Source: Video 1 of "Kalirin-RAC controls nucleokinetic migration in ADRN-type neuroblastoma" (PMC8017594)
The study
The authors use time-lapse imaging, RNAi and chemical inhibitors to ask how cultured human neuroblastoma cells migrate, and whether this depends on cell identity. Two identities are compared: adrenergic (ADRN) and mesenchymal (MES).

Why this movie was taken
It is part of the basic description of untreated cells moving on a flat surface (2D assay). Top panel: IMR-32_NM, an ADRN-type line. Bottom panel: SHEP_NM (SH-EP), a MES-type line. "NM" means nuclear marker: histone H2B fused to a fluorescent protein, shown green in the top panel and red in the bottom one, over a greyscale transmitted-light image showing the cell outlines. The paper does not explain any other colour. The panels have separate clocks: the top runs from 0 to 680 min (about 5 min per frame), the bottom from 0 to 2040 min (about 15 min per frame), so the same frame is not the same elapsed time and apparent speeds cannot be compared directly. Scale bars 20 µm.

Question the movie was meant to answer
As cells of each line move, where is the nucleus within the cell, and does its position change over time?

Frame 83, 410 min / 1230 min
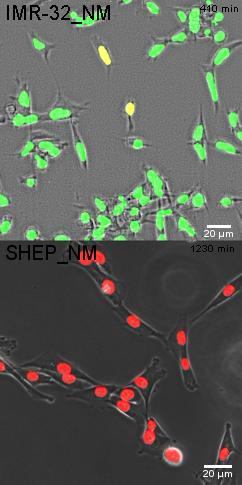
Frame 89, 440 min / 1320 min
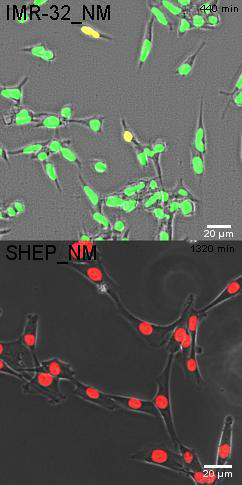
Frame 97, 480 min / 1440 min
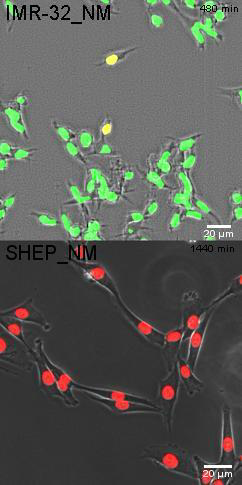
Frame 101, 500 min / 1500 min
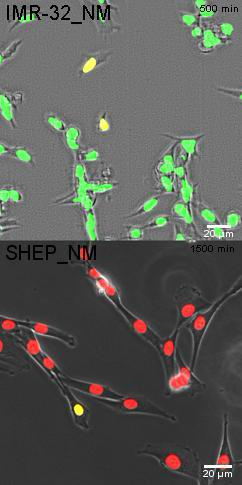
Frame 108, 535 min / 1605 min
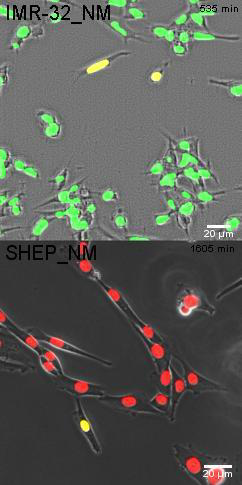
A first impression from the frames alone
IMR-32 nuclei transiently pinch into lobes and recover on a flat, unconfined surface. Seen: H2B outlines look pinched or two-lobed around 380, 415-425 and 510 min, then single and compact within one or two frames, sometimes as a rapid displacement occurs. Established: hourglass nuclei are familiar when cells cross external constrictions. Inference: here the cell's own thin process could act as the constriction, or perinuclear actomyosin could squeeze the nucleus, which would make the deformation self-imposed and part of the movement cycle. The saturated label, overlap or a binucleate cell could imitate lobes.

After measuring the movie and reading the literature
Neuroblastoma nucleus briefly pinches as cell moves
In one of two marked neuroblastoma cells crawling on a flat dish, the nucleus takes an hourglass shape three times and becomes compact again within about 15 minutes; this looks like the nuclear squeezing known from migrating young neurons, and the same paper already mentions nuclear deformation in these cells on collagen.

First what could not be tested: no movie carries a lamin or myosin label, the nuclear signal is saturated, and the only contractility test (ROCK inhibitor, Video 6) gave no verdict. So the cause of the pinching is unknown.

What is seen: in one of two marked IMR-32 cells the nucleus becomes an hourglass three times, at frames 84-86, 96 and 102-104. The neck falls to 0.59-0.76 of the smaller lobe's width in the clearest frames, roughly 3-4.5 um, and the nucleus stays one connected body at two thresholds. It is compact again one to three frames (5-15 min) later. The reported case at 380 min did not pass the measurement, and the second marked cell hardly pinches.

The link to rapid movement is weak. The three episodes end in jumps of 18-20 px (15-17 um) against a median of 5.3 px. But stretched nuclei without a neck also end in large jumps, in 4 of 7 cases, and neither neck depth nor elongation predicts the next step. Jumps after stretching are what the paper plots in Fig 1E; pinching adds nothing measurable here.

Could the lobes be two nuclei? Not excluded. All episodes are in the same cell, and the compact nucleus has about half the stretched area. Against it, the nucleus stays small and compact for six frames (89-94), and the unpinched cell shows the same halving. In frames 84-86 area passes from rear lobe to front lobe (95:57, 91:82, 60:85), but frames 103-104 show no such transfer.

The best support is Video 2, the same line on collagen. One of two isolated nuclei measured is necked at 0.66-0.79 in frames 110, 114 and 116-119, its rear:front area shifting from 511:219 to about 350:380, then is smooth from 121-122 with nearly constant total area. The measure is noisy between those frames, and the other nucleus does not pinch. These cells look exposed, so a self-made neck is plausible, but that is inference.

The paper already names nuclear deformations in the collagen assay, its response letter describes groove-less nuclei under ROCK inhibitor, and myosin-dependent nuclear squeezing is established in migrating interneurons. What remains new is small: a similar reversible shape on a flat dish, in one cell. Unsaturated confocal H2B with a lamin label, with and without blebbistatin, in many tracked cells would decide between one pinched nucleus and two nuclei, and identify the squeezer.

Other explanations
1. Binucleate cell or persistently bilobed nucleus: about 0.25, NOT excluded. FOR: all three episodes are in the same cell; stretched area (131-161 px) is about twice the compact area (56-73 px), and the compact nucleus is no larger than one lobe; label saturated. AGAINST: it stays compact and small for six frames (89-94, 56-67 px), so two nuclei would have to stay stacked; unpinched cell B shows the same area fall (140 to 62 px, frames 91-92). Video 2 shows that a single nucleus can do this in the line, not that this one did.
2. Two overlapping cells: about 0.04 for marked cell A, which is isolated in 84-86, 96 and 102-104; explains many unmarked green hits.
3. Motion blur, frame blending or compression: about 0.03; the shape lasts three frames, agrees with the outline, and no frames repeat.
4. Mitosis: about 0.03; one compact body returns each time, no daughter.
5. Myosin squeezing versus process neck versus microtubule pulling: not separable here. In Video 6 (ROCK inhibitor) nuclei look mostly smooth in the four frames viewed, but the automatic neck measure gives 6 of 135 detections below 0.75 and 16 below 0.85, including a run at 81-84 (0.74-0.80) not checked by eye. Taken at face value those would count against a strict need for ROCK.

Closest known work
Nearest, opened: PMC8017594 (source): nuclear deformation in the same line on collagen, hourglass passage visible in Video 2. Left as new: only that a similar reversible shape occurs on a flat dish, in 1 of 2 marked cells.
Opened: PMC7490296 (review): actomyosin at the rear squeezes the nucleus in migrating interneurons and blebbistatin abolishes squeezing and translocation (citing Bellion 2005, Schaar & McConnell 2005, Martini & Valdeolmillos 2010; originals not opened). Same: squeezing by the cell itself within the migration cycle. Differs: neurons, mechanism tested.
Opened: PMC11310688: dynein and kinesin-1 move the nucleus in cultured cerebellar granule cells; the passages read do not describe a recovering dumbbell.
Not opened (abstracts only): PMC4796365 (perinuclear Arp2/3, external constrictions), PMC9377710 (bilobed nuclei in Xenopus extract), PMC5331215 (drebrin, two-stroke nucleokinesis).
Seven searches (38 gave these; six in all are cited) found no report specific to flat-plated neuroblastoma; that is a limited search.

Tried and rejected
- Neck or elongation as predictor of the next step: no significant correlation in either cell; pinched 3/3 versus unpinched 4/7 large jumps, not distinguishable.
- Frame 77: fails the measure. Frame 63: overlap.
- Population rate from green nuclei: unusable, touching pairs.
- SH-EP as a negative: not established; detected shapes are mostly touching or dividing cells, and the panel has 15-min frames.
- Video 3: colcemid 19% of detections necked, dominated by touching nuclei; only 50 cytochalasin detections, none necked; thresholds unsuitable, discarded.
- Video 6 (ROCK inhibitor): 6 of 135 detections below 0.75, unchecked, no verdict.
- Video 5 too coarse; Video 7 sampled only.
- My earlier use of Video 2 frame 120 (167:544) was dropped: its neck ratio is 0.88, so its lobe split is arbitrary.

